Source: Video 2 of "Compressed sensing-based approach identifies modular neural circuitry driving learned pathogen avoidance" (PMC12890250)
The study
The authors place adult C. elegans on small lawns of pathogenic Pseudomonas aeruginosa (PA14) or harmless E. coli (OP50), film them for many hours, and look for the neurons that control how worms behave towards the lawn.

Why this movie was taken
It is part of the basic description of the behaviour, one of three movies of the lawn assay taken at different times (2, 8 and 14 h into the assay); this one is from 8 h. In the standard assay, 10 one-day-old adult hermaphrodites, raised on OP50, are put on a lawn grown from a 5 µl drop on an agar plate; a ring of filter paper around the lawn keeps worms from escaping to the plate edge. The caption does not state strain or bacterium; from the text, probably wild-type worms on PA14. Single greyscale panel, transmitted/reflected light, no fluorescent marker. The printed clock runs from 0.0 to 30.0 min, apparently counted from the start of this clip. No scale bar.

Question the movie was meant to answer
At this stage of the assay, where are the worms relative to the lawn, and how do they move with respect to it?

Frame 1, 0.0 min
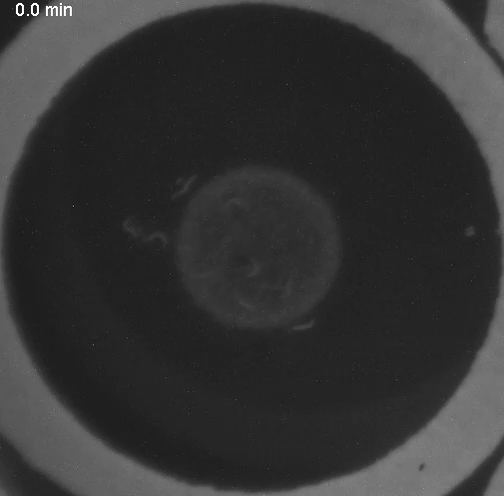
A small group of adult C. elegans is choosing whether to stay in a bacterial lawn that is both food and, if this is PA14 as is likely, a pathogen. Worms on nutritious bacteria normally slow down, feed by pharyngeal pumping and turn back when the head meets the lawn edge. In other work, PA14 is at first attractive, then avoided over hours as bacteria bloat the gut and worms sense bacterial metabolites, RNAs and the oxygen-poor lawn; chemosensory, oxygen-sensing and neuromodulatory neurons contribute (PMC11094273). Being on the lawn therefore reflects a balance between entering, leaving and re-entering, which this clip can probe at 8 h.

The population is now split. Five worms lie in the lawn, faint against the bacteria, and four are on bare agar. Those outside have not dispersed toward the filter-paper ring: they sit within about a body length or two of the edge, one almost touching it, so the lawn probably still holds them through odour or recent contact. Several have the sinuous posture of crawling worms. A single frame cannot show whether they are leaving, returning or lingering, and it does not distinguish pathogen avoidance from ordinary foraging excursions; repeated crossings, or their absence, will help with the first.

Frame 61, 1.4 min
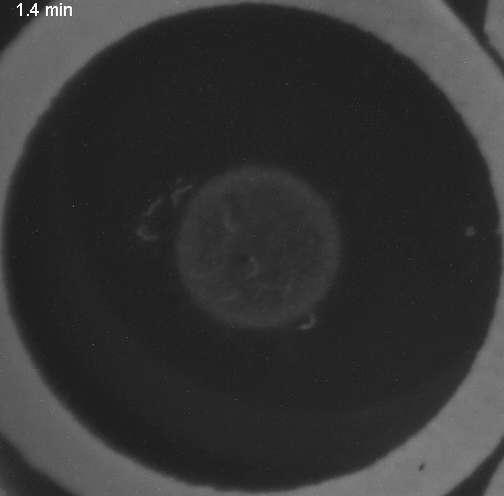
The worms outside are lingering at the lawn margin rather than leaving, and none makes a clear full crossing in this interval. A well-fed adult crawling freely on bare agar can cover many body lengths in 1.4 min. Yet the worms here shift by only about one or two, bending and changing course, so they are probably mixing short forward runs with reversals.

The worm beside the lower edge bends one end against or just into the bacteria by about 0.5 min, but most of its body is still outside at 1.4 min. One of the pair farther out approaches the lawn, then pulls back and curls as its neighbour moves away along the margin. Such partial contacts fit sampling of bacterial cues without commitment to enter, though heads cannot be told from tails.

Inside, one worm turns and shifts by about a body length while another hardly moves, as expected of slow, feeding animals; pumping is not resolved.

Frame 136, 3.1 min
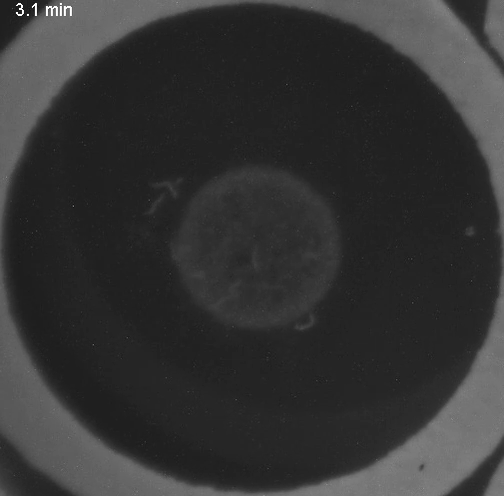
One worm has now completed a re-entry, so at 8 h being outside does not yet mean lasting rejection of the lawn. The curled animal on bare agar straightens by 1.9 min, reaches the margin by 2.0 min and is wholly within the bacteria by about 2.5 min. A run this direct suggests that it followed bacterial odour, though chance contact is possible. The margin bulges where it entered and stays that way at 3.1 min, because the worm stops just inside the rim instead of crossing the lawn.

Its two neighbours do not follow; they slide against and across each other on bare agar. The worm at the lower edge keeps bending there, with one end at the bacteria. I see no exit.

Inside, one worm travels about two body lengths past the central animal into the lower lawn, and another shifts about one toward the margin, while the central one barely moves. That revises my picture of uniformly slow feeders: the contrast resembles roaming and dwelling, states linked in other work to PDF and serotonin signalling.

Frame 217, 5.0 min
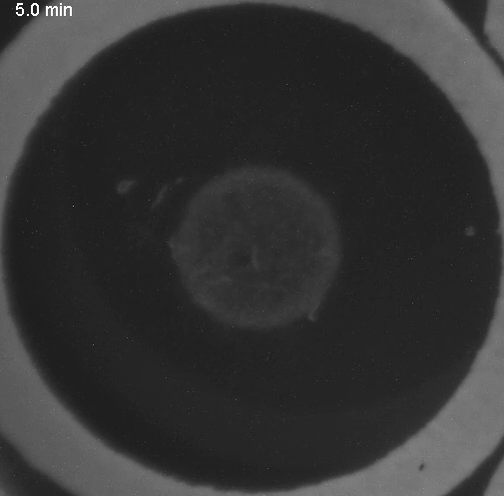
A second worm starts to enter the lawn, after minutes of partial contact rather than in one direct run. The animal at the lower edge stays hooked against the bacteria until about 4.5 min and straightens at 4.6 min. From 4.7 to 4.9 min most of it is still on agar with one end at the bacteria, and only at 5.0 min has it slid in along the rim until a short end remains outside. Contact sampling may have tipped it from hesitation toward entry; a change in chemosensory, oxygen-sensing or feeding drive could do this, but the movie cannot say which.

The former pair on bare agar separates. One worm moves about a body length or more away from the lawn, then coils tightly at 5.0 min, perhaps in an omega turn that would reorient it. Its neighbour barely shifts, so nearby animals in similar surroundings are behaving differently.

Inside, the central worm bends briefly at 3.4–3.7 min and straightens in place, consistent with dwelling; another rests near the far margin, and others move through the lower lawn. I see no complete exit.

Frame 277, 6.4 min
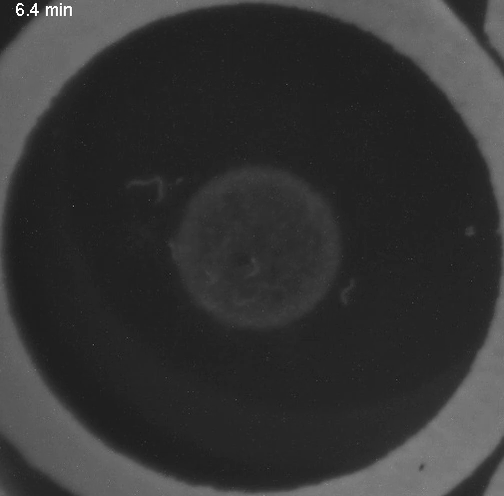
The worm that was entering at the lower edge does not go through with it: the entry is aborted within seconds, before the whole animal is ever inside, so this is a reversed approach and not yet an exit. Much of its body lies outside again by 5.1–5.2 min, it is free on bare agar by 5.5 min, and it then stays within about a body length of the margin to 6.4 min. Because it emerges where it went in, it may have backed out, a reversal typically driven by AVA command interneurons, but head and tail cannot be told apart. The contact may have become aversive, or this may be ordinary edge exploration; either way the choice is quickly reversible.

The coiled worm uncurls by 5.2 min and ends up almost touching its neighbour. That fits a reorienting turn and argues against departure.

Inside, the central worm bends but stays put, still dwelling, while others shift through the lower lawn and one that had rested at the far margin starts to move along it.

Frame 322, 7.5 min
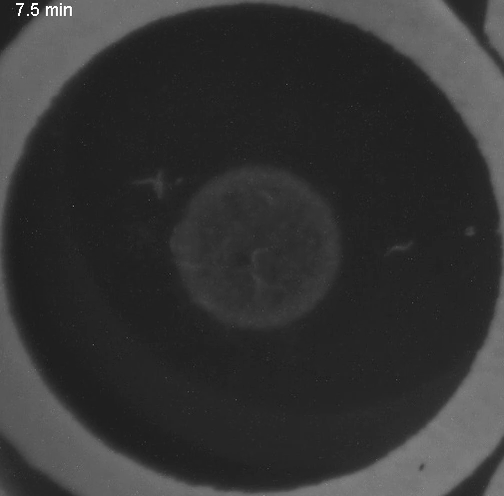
The worm that aborted its entry has now switched from lingering at the margin to leaving the lawn area. Until about 6.9 min it flexes almost in place beside the edge, then straightens and runs outward, ending about two body lengths from the bacteria by 7.5 min. A pause followed by a sustained run suggests that reversals and turns gave way to forward crawling, typically driven by AVB and PVC command interneurons. Waning attraction or active avoidance could each explain this, and it may still turn back. The lawn's hold on nearby worms is thus looser than I first suggested.

The pair on the opposite side stays put, one bending until they cross at 7.5 min, so departure is an individual decision.

Inside, the central worm straightens, then hooks again, still dwelling. A worm from the lower lawn moves up to touch it, and another becomes visible crossing the upper lawn, probably roaming. I see no clear entry or further exit.

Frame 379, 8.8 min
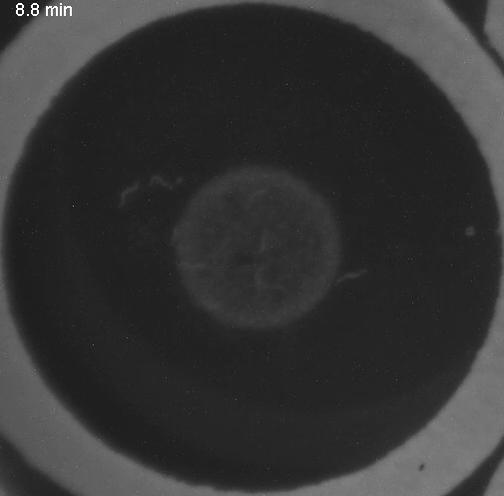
The worm that ran outward has reversed its decision, so its run was an excursion of about a minute rather than the departure I described. It bends sharply about two body lengths from the lawn at 7.9 min and flexes there until about 8.4 min. It then reorients by 8.6 min and covers more than a body length straight to the lawn, touching the edge at 8.8 min. In other work, worms moving down an odour gradient turn more often, and AWC, AIB and AIY neurons help set that turning. Such a mechanism could bring this worm back, although local search after losing food would look similar.

The opposite pair separates, touches again and separates, with neither worm entering.

Inside, the roaming worm fades from view near the upper margin and is visible within the lawn again by 8.6 min, probably having turned back at the edge. The central worm unhooks by 8.2 min and shifts by less than a body length, so it is still largely dwelling. I see no completed entry or exit.

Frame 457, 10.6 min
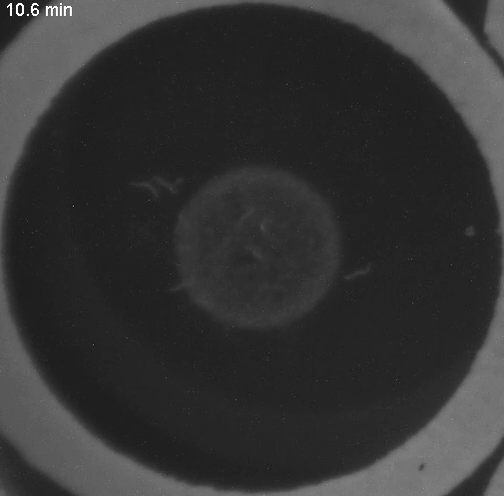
Worms inside the lawn are now testing its boundary, but none completes an exit. One probably presses against the margin from within: the earlier bulge sharpens at 9.4 min, a small tip shows at the edge by 9.7 min, and the outline is smoother by 10.6 min. The bulge I noted earlier is therefore probably reshaped by worms, not just a trace of that entry.

Farther along the same side, another worm projects about half a body length onto bare agar from 10.0 min and stays there through 10.6 min. This fits a head poke, in which a worm samples the agar before either withdrawing or leaving; food-edge and oxygen cues could hold it there, though its head is not resolved.

The returning worm lingers at the opposite edge, then backs off slightly without entering, so reaching the bacteria again does not commit it to feed. In the outside pair, the farther worm curls, straightens and rejoins its neighbour.

Inside, the roaming worm slows near the central one, probably shifting toward dwelling.

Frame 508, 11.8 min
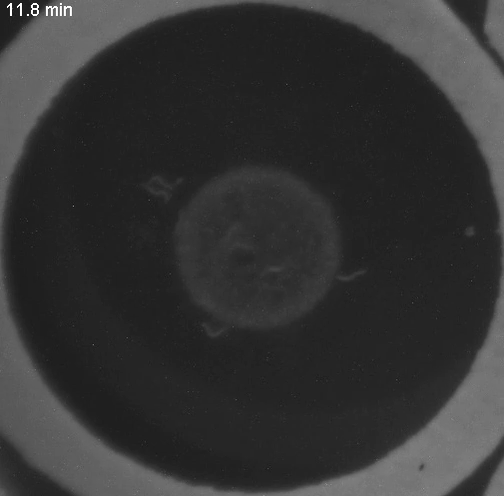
The head-poking worm has gone on to leave, making the first full exit in this clip, though it remains tied to the margin. Its projecting end withdraws by 11.0 min, its body bends at the edge just beyond that point by 11.2 min, and nearly all of it is on bare agar by 11.4 min. It then follows the margin and hooks back, with one end against the bacteria at 11.8 min. The poke therefore preceded a withdrawal and then an exit. In other work, most edge encounters end in a head poke and return, and leaving is the rarest outcome (PMC10752585); hugging the edge suggests lingering attraction rather than flight.

The worm across the lawn shuttles by less than a body length and ends with its tip at the edge, still not entering. The outside pair stays in contact as the farther worm folds alongside its neighbour.

Inside, the former roamer stays where it slowed. It is the long-time central dweller that now sets off, curving round into the lower lawn from about 11.1 min, while the worm that had come up beside it settles by the darker central patch. Individuals thus switch between staying and travelling within minutes.

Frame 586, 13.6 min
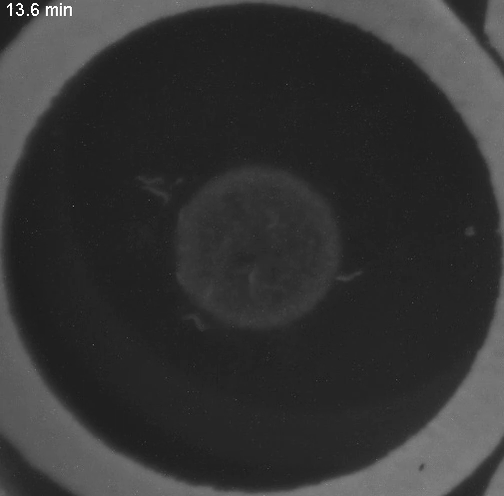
The lawn continues to hold the worms outside at its margin: none completes an entry or exit. The worm that recently left coils tightly beside the edge at 12.1 min, travels about a body length along the margin by 12.7 min, then is back near its starting point by 13.0 min. The coil may be a reorienting turn, and this back-and-forth supports edge-bound search over flight. The worm across the lawn keeps its tip at the bacteria and barely changes posture, so its shuttling has given way to a pause; it could be feeding or sampling there, but its head is unresolved. The outside pair bends in place, still in contact.

Inside, the travelling former dweller meets the worm beside the dark patch at 12.1–12.4 min. The latter then crosses into the upper lawn by 13.0 min, perhaps prompted by touch, while the traveller probably stays just below centre and swings its body around by 13.6 min, though the contact could hide a swap. The roamer, quiet since about 9.4 min, moves again: from 12.5 min it heads for the margin and by 13.6 min lies along the rim near the worm that left, so its slowing was a pause of about three minutes.

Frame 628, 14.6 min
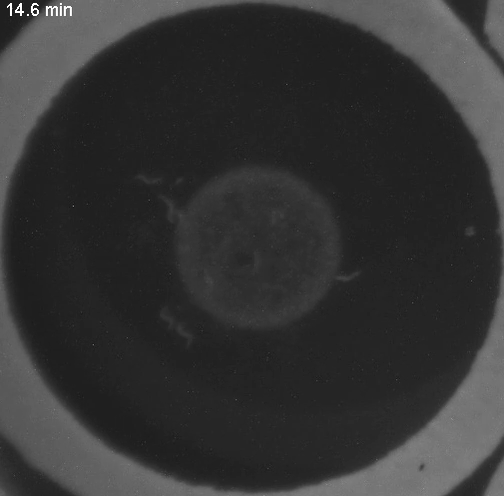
A second worm has left the lawn, so animals at 8 h are still moving out as well as probing the edge. It is the roamer that had been lying along the rim: by 13.8 min it emerges through the margin beside the earlier leaver and tangles with it, and by 14.1 min two separate worms lie there. One coils tightly at 14.5 min, and both then stretch out on agar within about a body length of the bacteria. In other work, most departures arise from the roaming state (PMC10752585), which this one fits loosely, since the worm had paused for minutes before its final move. Touch from its neighbour may have prompted the coil, but contact hides which animal is which.

The outside pair splits, and by 14.6 min one worm has one end at the lawn edge, a renewed approach that is not yet an entry. The worm across the lawn keeps its tip at the bacteria.

Inside, the worm below centre holds its place until 14.5 min, then shifts slightly inward, while the upper one and another near the lower rim hardly move, consistent with dwelling or a pause.

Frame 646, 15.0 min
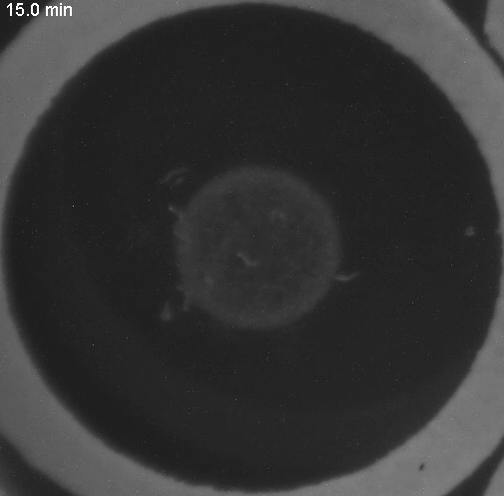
Two worms outside are now sliding into the lawn edge almost together, so animals on agar still choose to come back. The member of the outside pair that had one end at the edge hooks there at 14.7 min. By 14.8 min it has slid against or into the rim, leaving a short end on agar, but it meets another worm already lying inside the rim, so how far it has gone in is uncertain. One of the two recent leavers, the one nearer the bacteria, turns toward the lawn at 14.7 min and lies mostly in the rim by 14.9–15.0 min. Neither entry is yet complete, and the earlier aborted entry shows they could reverse. Returning so soon after leaving fits brief excursions driven by lingering attraction better than lasting aversion; in other work, worms leaving a small food lawn usually re-enter within 1–2 min (PMC10752585).

The other leaver stays out and coils tightly, perhaps reorienting. The worm across the lawn holds its tip at the edge.

Inside, the worm below centre extends inward, curls at 14.9 min and is back over a darker, perhaps thinner, patch by 15.0 min, so this looks like local turning rather than roaming.

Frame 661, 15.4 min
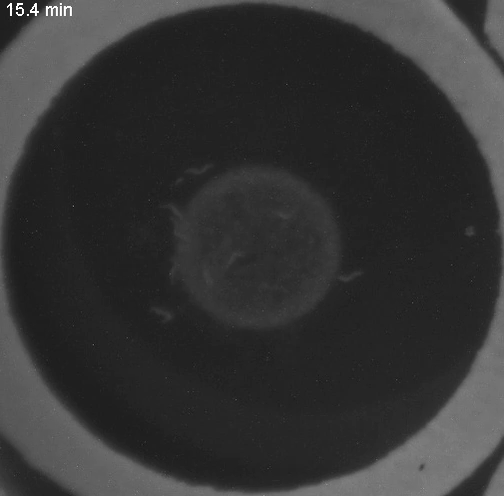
The lawn margin is acting as a place of repeated sampling: neither of the two near-simultaneous entries has gone through. The worm from the outside pair slides back out, with much more of its body on agar by 15.4 min. The recent leaver hooks out of the bacteria at 15.1 min, bends sharply along the edge at 15.2–15.3 min, and then lies along the margin. Both stay in contact with the bacteria, so attraction and withdrawal probably remain closely balanced, although edge feeding could look similar.

The coiled worm stays tightly balled until 15.2 min and stretches out by 15.3 min without approaching the lawn. That is long for a single omega turn, so repeated bending is possible. A worm from the opposite group crawls along just outside the edge, while the worm across the lawn barely moves.

Inside, the worm below centre swings its body axis by 15.4 min with little travel, again local turning.

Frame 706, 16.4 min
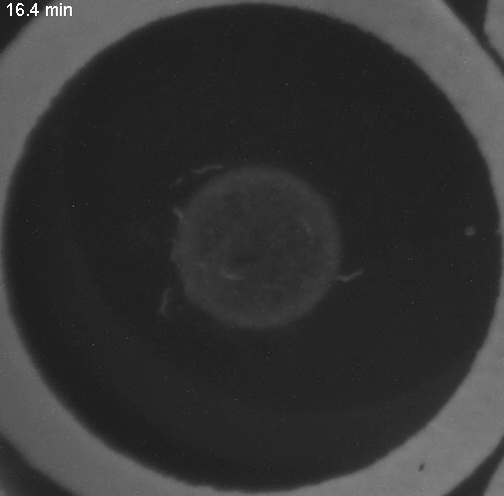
The margin worms have swung back toward the bacteria, and at least one now lies within the rim, so sampling at the edge again tips toward entry. The animal from the outside pair bends along the margin at 15.6–15.7 min, projects outward again at 15.9 min, and has only a short end on agar by 16.4 min. The recent leaver slides along the rim until it meets the worms there at 15.7–15.9 min; from 16.1 min a faint body lies wholly inside the rim farther down, but their contact hides whether this is the leaver or the worm already inside. Such repeated half-crossings suggest opposing attractive and aversive cues, or simply edge feeding.

The previously coiled worm reorients by 15.6 min and then barely moves, within about a body length of the lawn. The worm skirting the upper edge also slows nearly to a stop, and the one across the lawn keeps its tip at the bacteria.

Inside, the worm below centre touches another end to end, making a deep V from 15.5 to 16.2 min; they part, one staying below centre while the other stays near the rim on the flank where the edge worms gather. The upper worm, until now nearly still, drifts about a body length toward the margin, so its quiet spell was a pause.

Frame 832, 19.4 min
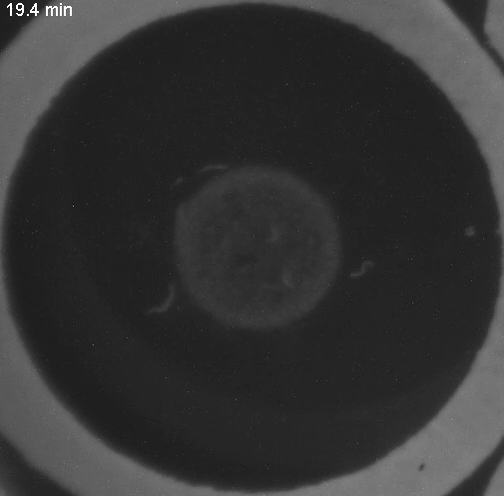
One worm has probably gone in as another came out, so individuals still trade places across the lawn edge while the group stays clustered there. The worm that had been half-crossing from the outside pair projects farther onto agar by 17.4 min, shows only a short end at 17.9 min and is no longer visible outside by 18.3 min. That fits a completed entry after long edge sampling, though the bacterial rim may hide it.

Farther down that margin, a worm from within the rim pushes out at 17.1 min and lies beside the resting worm on agar, draws back to the edge at 17.9–18.1 min, bridges it again from 18.2 min, and has two bodies side by side on agar by 18.9 min. By 19.4 min they form one curve longer than a single worm, so they probably overlap. Leaving here took a failed first attempt, as it did for the first worm to exit.

The worm across the lawn finally breaks contact, retreating less than a body length by 19.4 min; sampling or edge feeding may have ended.

Inside, the worm below centre moves across, meets the upper one by 18.9 min and separates, so its local turning has given way to modest travel. Another interior worm slips into the rim by about 17 min.

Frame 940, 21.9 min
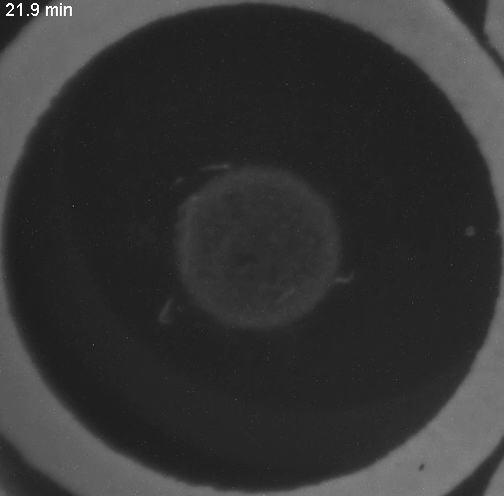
The worm across the lawn turns a retreat into an approach, so its loss of contact was not a lasting departure. It drifts out to about a body length or more from the edge, takes a sharply bent posture at 20.2 min, and has one end in the bacteria by 21.0 min. It then stays half in and half out through 21.9 min, an incomplete entry. This out-turn-return loop resembles the earlier excursion and fits turning triggered as bacterial cues fade, though local search could look the same.

On the opposite side, the overlapping worms stretch toward the margin from 19.8 to 21.6 min. One has then probably re-entered: from 21.7 min a faint body moves up inside the rim as the shape outside shortens, and only one hooked worm remains on agar at 21.9 min.

Inside, one worm crosses from the centre through the upper lawn and joins others in the distorted margin by 21.0–21.4 min, probably roaming, while another stays in the lower lawn. At least three bodies now lie along that rim, which explains why the lawn interior looks nearly empty. The worm along the upper edge hardly moves, so pausing is not confined to dense bacteria.

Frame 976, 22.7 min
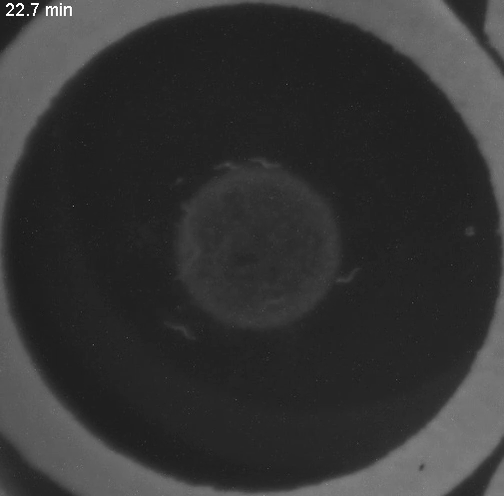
A worm from inside has left the lawn while a neighbour on the same side only probes the agar, so similar edge contact again ends in different choices. The leaver bends out of the distorted margin by 22.3 min, meets the worm resting along the upper edge at 22.4 min, and two separate animals lie there from 22.6 min. Both are sinuous, so touch may have roused the resting worm, though contact hides which moved ahead. The roamer that reached this margin earlier could be the leaver.

The neighbour extends about half a body length onto agar by 22.3 min, then withdraws to a short tip by 22.7 min. This fits a head poke ending in retreat, although its head is unresolved.

The half-entered worm across the lawn slides back until only one end touches the bacteria, another entry undone. The hooked worm uncurls by 22.6 min into one sinuous body, favouring my idea that its overlapping partner had slipped back inside. Within the lower lawn, one worm creeps less than a body length, consistent with slow feeding.

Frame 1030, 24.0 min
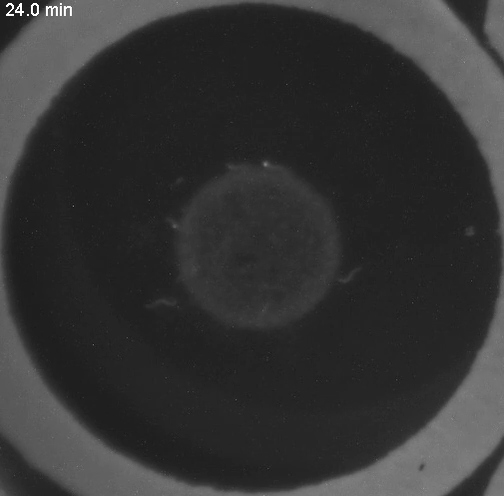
Edge worms keep reversing their choices, and I see no clear completed entry or exit. The head-poker whose retreat I treated as the outcome extends again by 22.9 min, slightly farther along the margin, and still has about half a body length on agar at 24.0 min. Its withdrawal was therefore only a pause in repeated sampling, perhaps because cues for leaving and staying remain nearly balanced.

Of the two worms along the upper edge, one slips against or into the bacterial rim by 23.1–23.3 min, projects outward at 23.6 min, then lies along the edge again. This could be sampling or edge feeding.

The outside worm on the lower flank bends sharply from 23.3 to 23.8 min and straightens with its body axis redirected toward the lawn, yet no clear net approach. This resembles a reorientation, although its head is unresolved. The worm across the lawn barely moves.

Inside, the lower-lawn worm hooks and swings its axis toward the margin with little travel, so local turning replaces creeping.

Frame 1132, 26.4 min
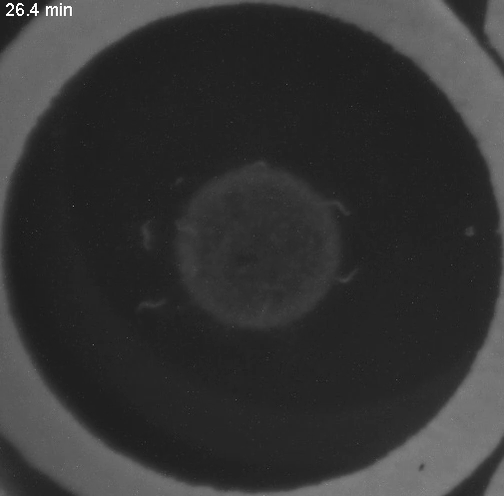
The repeated sampling by the head-poking worm has ended in an exit, so prolonged probing can precede leaving as well as retreat. It keeps one end in the bacteria while extending farther onto agar through 26.1 min. By 26.2 min it is free, and at 26.4 min it lies about a body length outside, turned roughly parallel to the margin. The slow extension and quick release suggest a gradual tipping of the balance between staying and leaving, though the cue is unknown. A second worm lies end to end behind it in the rim: together they are longer than one body at 26.1 min, and when the first pulls free the other keeps its place with its tip just out, so this gap now serves more than one animal.

Along the upper edge, one worm breaks from its partner by 24.7 min, follows the margin, bends sharply at 25.2–25.6 min and ends with one end at the bacteria and the rest on agar. This supports edge-bound search. Its partner hugs the rim, possibly feeding.

The lower-flank worm drifts slightly outward, so its turn toward the lawn did not become an approach. The worm across the lawn still lingers at the edge. I see no clear entry. Two worms remain inside, one in the lower lawn and one in the rim, and hardly move.

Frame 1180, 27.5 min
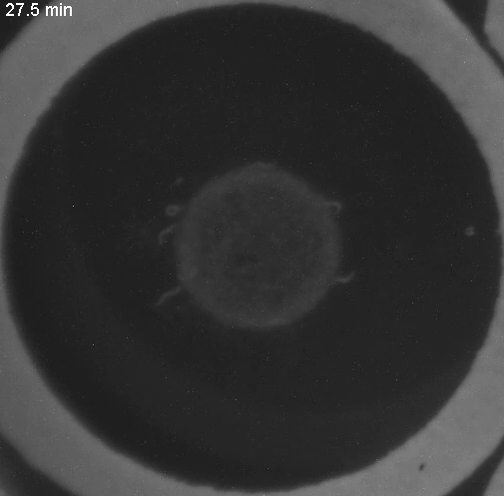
The worms outside are drawing back to the margin even as another comes out, so leaving still looks like a short excursion rather than dispersal. The worm that had just exited after long probing bends into a C by 26.6–26.7 min and crawls back by 26.9 min. There it meets the second worm, which is emerging from the rim. They tangle at 27.1 min. By 27.5 min one is coiled and the other bent, both outside close to the bacteria. This is probably one more exit and one return without entry, though contact hides which animal is which; touch may have triggered the coil.

The lower-flank worm also comes in, touching the edge by 26.6–27.1 min, where it meets the end of a worm lying inside the rim, so its earlier reorientation was followed by an approach after all, perhaps guided by odour. The upper-edge searcher hooks and pulls more of its body against or into the lawn without clearly entering. Its former partner and the worm across the lawn barely shift. Inside, the lower-lawn worm swings round to lie along the rim without coming out.

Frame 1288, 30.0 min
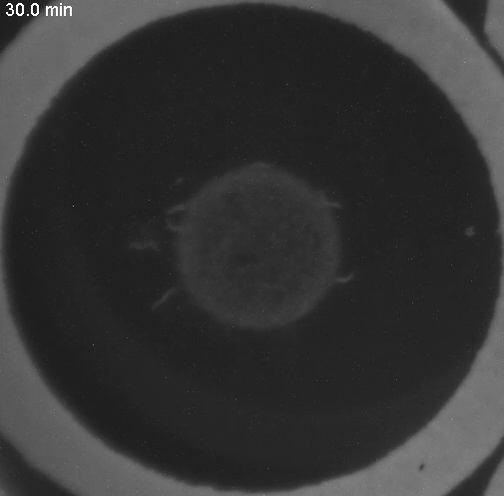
The lawn margin has become the group's main gathering place, with fresh exits still followed by approaches. The worm lying in the rim pushes through it from about 27.7 min, is mostly on agar by 28.2 min and touches the curled animal there at 28.3 min. By 28.7 min one of them has an end at the lawn; it slips almost wholly into the rim at 28.9–29.0 min, then pokes out again from 29.2 min. The other stays outside, balls up at 29.4 min and straightens by 30.0 min, about half a body length or more from the edge. Contact hides which worm returned, and touch may have prompted the split.

The coiled worm opens by 28.1 min and slides partly into the rim. The upper-edge searcher unhooks into a similar straddling posture, and the lower-flank worm holds one end at or near the edge.

Six worms now touch or nearly touch the margin, one is farther out, and one stays inside, creeping about a body length along the lower rim. Five were inside at the start, so worms have moved from the interior to the edge, though bacteria may hide another body. Continued attraction with reluctance to stay would explain it; without an OP50 comparison, the movie cannot assign this to pathogen avoidance.

